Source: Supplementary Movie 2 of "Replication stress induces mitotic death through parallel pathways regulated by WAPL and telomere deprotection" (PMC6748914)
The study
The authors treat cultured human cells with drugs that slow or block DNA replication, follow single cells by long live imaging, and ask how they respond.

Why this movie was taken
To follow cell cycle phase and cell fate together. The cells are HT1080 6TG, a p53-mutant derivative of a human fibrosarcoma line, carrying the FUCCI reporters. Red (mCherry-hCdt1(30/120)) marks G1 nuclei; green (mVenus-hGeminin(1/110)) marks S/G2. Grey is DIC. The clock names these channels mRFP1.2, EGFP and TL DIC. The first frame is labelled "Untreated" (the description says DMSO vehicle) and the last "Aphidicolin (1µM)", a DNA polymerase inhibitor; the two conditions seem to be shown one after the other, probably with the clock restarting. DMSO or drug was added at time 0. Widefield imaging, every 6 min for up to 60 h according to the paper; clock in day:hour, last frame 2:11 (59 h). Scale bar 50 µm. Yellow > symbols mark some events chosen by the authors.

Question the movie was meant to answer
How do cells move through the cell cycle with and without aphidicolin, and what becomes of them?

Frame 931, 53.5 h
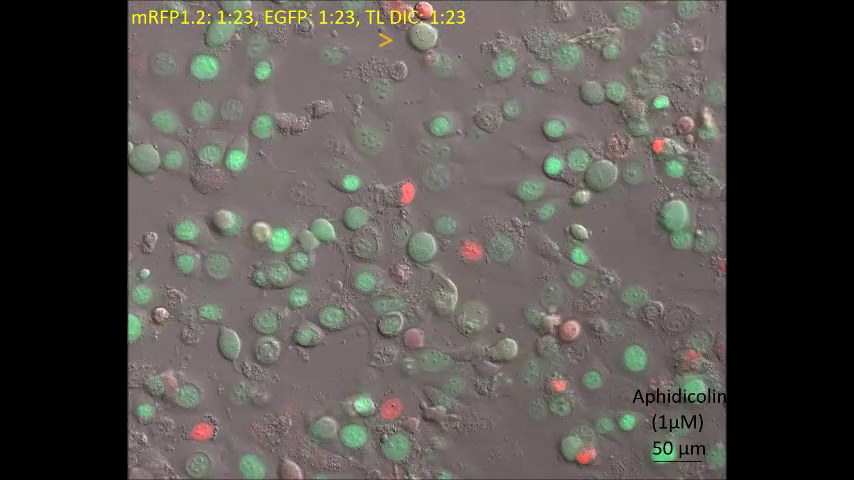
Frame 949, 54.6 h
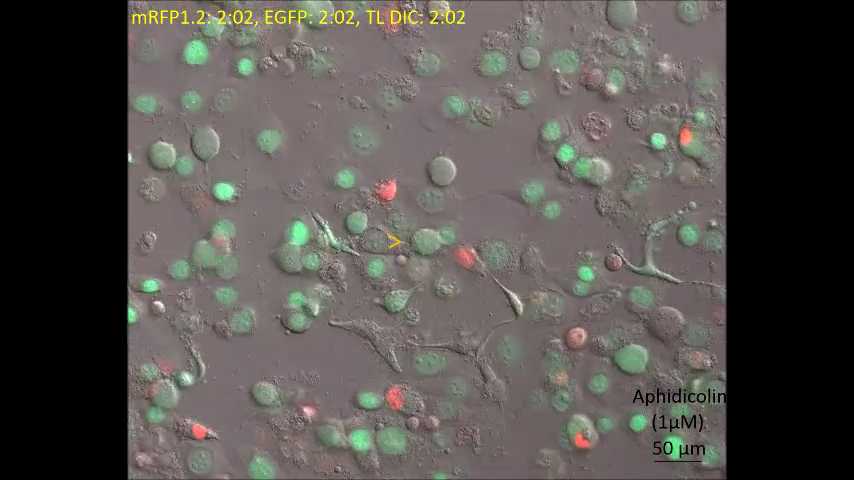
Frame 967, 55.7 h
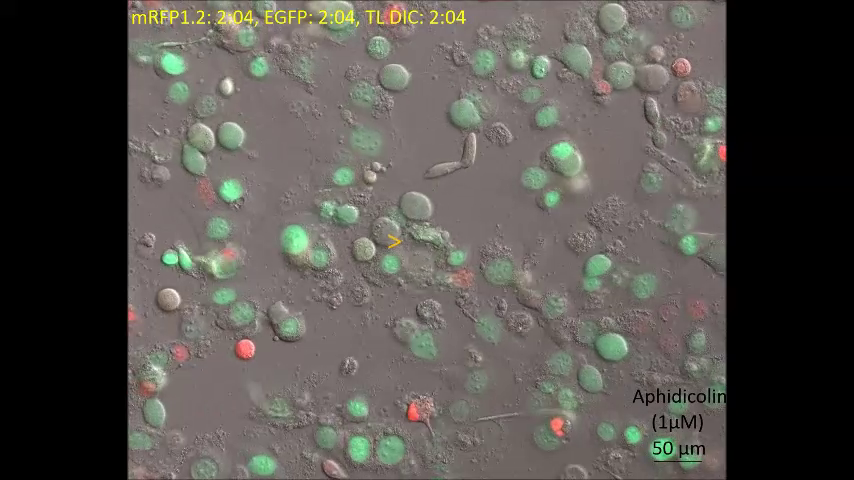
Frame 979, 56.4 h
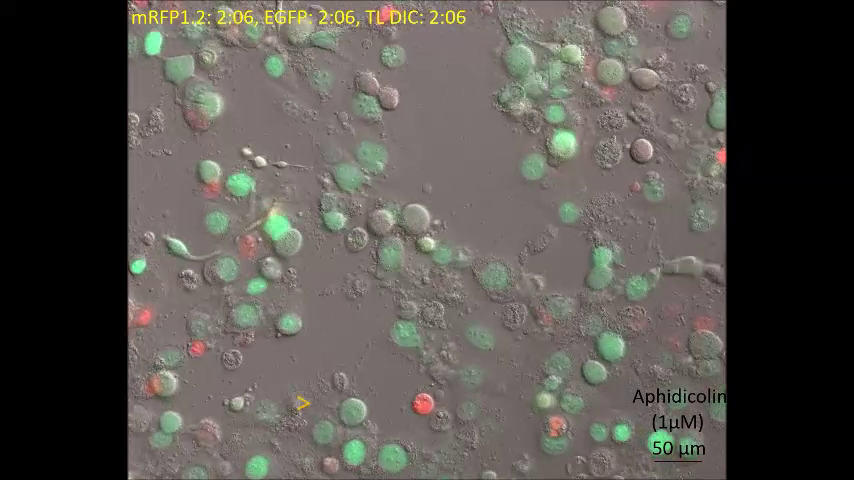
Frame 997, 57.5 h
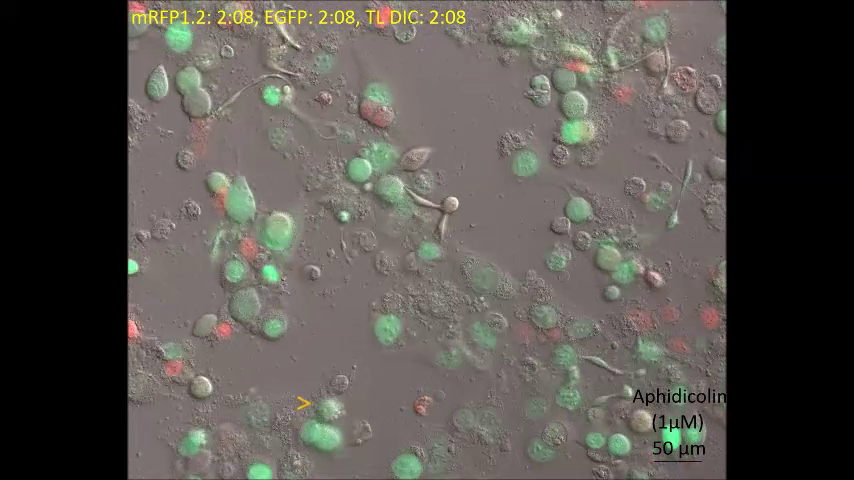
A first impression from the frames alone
Rounded cells bleb, then become spindles, arms or looping strands, and some recoil. After hours as smooth balls, cells bleb and within an hour are drawn into strands or long branched arms; several then snap back to small balls with tails, often with geminin still present. This is more elaborate than simple apoptotic fragmentation and can imitate respreading after slippage. Recoil suggests the contractile cortex or elastic tethers stay active after commitment to death. Inference: actomyosin contraction against residual adhesions, or microtubule-based protrusion, or passive pulling by moving neighbours and flow. It may also be a feature of death from replication-stressed mitosis specifically.

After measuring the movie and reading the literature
Dying rounded cells throw out long arms, recoil
In a few closely followed human tumour cells dying under a DNA-replication blocker, the surface bubbles and the body then stretches within about an hour into a strand or branched arms, and some pull back into a small ball, which looks like a late stage of ordinary programmed cell death.

First, what could not be tested: no movie carries actin, tubulin, caspase or a membrane dye, and no other death inducer is shown. Cause and mitotic specificity are therefore inference.

What is seen is clear. Of 4 cells followed in aphidicolin, 3 blebbed and were then drawn into strands or branched arms within about an hour, and 2 of those 3 pulled back into small balls; the fourth blebbed and was fragmenting when my view ended. Cell A went from ball to a two-armed strand of about 120 px (roughly 125 µm) and back in about two hours. Cell B made a Y of up to 142 px and pulled back within about an hour. The reader's 'hours as balls' was checked for only one cell (at least 2.4 h), and that one fragmented. Strand-like objects rise after about 30 h of drug, but the counter also catches debris and failed as a control on untreated Movie 1, so the rise is only a trend.

The behaviour repeats in Movie 1, including arms over bare glass that collapse into beads, and without recoil in the 2 labelled cells of Movie 3. There, condensed chromatin lies in the stretched bodies, which argues against respreading after slippage for those cells. Movie 4, lacking BAX and BAK, shows no recognisable arms in sampled frames, but little death is in view.

The interpretation is partly supported. Shape keeps changing, outward and inward, after blebbing begins. Whether contraction against old adhesions, microtubule extension or tugging by neighbours drives it is open; neighbour motion was judged by eye only. Mitotic specificity is not supported: one red G1 cell also made a short spindle and the paper's interphase-death example ends drawn-out. Both are milder, and death of that G1 cell was not confirmed. Against a simple apoptosis reading, the paper finds Type 2 death independent of BAX/BAK, yet the Type 2 cell makes arms.

Figures 1-3 were viewed; Fig. 2a shows the drawn-out body without comment. Text, Methods, review file and supplement text were searched by keyword; Figs 4-8 and supplementary figure images were not opened. The nearest known result is irregular genotoxic apoptosis with protrusions or microtubule spikes (PMC5713361), with post-bleb apoptopodia (PMC4490561) and ROCK1-dependent retraction (PMC12528690). What is left as new is the setting and the timing in a few cells. The useful point is caution: a dying cell can look spread in a single still.

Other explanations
As driver of the arms (none tested):
1. Actomyosin contraction against residual adhesions and old retraction fibres, about 45%. For: taut pointed arms, recoil with a trailing fibre. Against: span grows to 4-5 ball widths in 16-30 min in cell A.
2. Microtubule-based extension, about 35%. For: growth in length after blebbing, smooth looping arms; published apoptotic microtubule spikes. Against: no tubulin image.
3. Passive pulling by neighbours or flow alone, about 15%. For: many arm ends touch neighbours or debris. Against: bare-glass arms in Movie 1 with little neighbour movement by eye, unmeasured.
As other readings:
4. Specific to death from replication-stressed mitosis, about 10%. Against: 1 red G1 cell in aphidicolin, not seen as a mitotic ball, elongated to a short spindle and rounded at 661-671, though its death was not confirmed; the paper's Fig. 2a interphase-death row ends drawn-out. For: both are milder than the mitotic cases. No paclitaxel or staurosporine comparison exists here.
5. Respreading after slippage, under 5% for the cells followed (collapse; condensed chromatin in 2 of 2 Movie 3 cells); not assessed for others.

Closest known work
Nearest: PMC5713361 (opened, passages), a review. Irregular-shaped apoptosis after genotoxic drugs (H460, HeLa, MCF7, LLCPK-1α): contraction without detaching, frequent membrane protrusions or microtubule spikes, reassembled microtubules. Left as new: only the setting (aphidicolin, HT1080, out of mitotic arrest) and the time-resolved extend-and-recoil in a few cells.
PMC4490561 (opened, passages): apoptopodia form exclusively after onset of blebbing in T cells; beaded forms in monocytes. Same order; differs in thin strings from leukocytes, not whole-body arms.
PMC12528690 (opened, passages): ROCK1-regulated retraction of adherent apoptotic cells leaving substrate-bound actin-rich tracks. Same: retraction after commitment; differs: footprint stays within the original outline.
PMC12817897 (not opened, abstract): detyrosinated tubulin in beaded apoptopodia.
PMC6748914 (source, opened): see above.

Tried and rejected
Untreated baseline for the strand counter: 0-4 objects per frame here but 9-19 in Movie 1, where it marks ordinary cell edges; it failed as a control, so the rise in drug cannot be called strand-specific. In Movie 1 the count at 50 px also falls late, 12.7 at 42-48 h to 6.0 at 60 h. A looser detector outlined round cells and was replaced. Untreated death with arms: one bright red cell rounded with a short point but made no long arm; too few for comparison. Late red signal beside strands lies among touching cells, so not used. The green-minus-red jump to 20 in cell B at 951 is probably another object. Nine searches found no paper with this exact sequence in HT1080 or after mitotic arrest; they match titles and abstracts only.

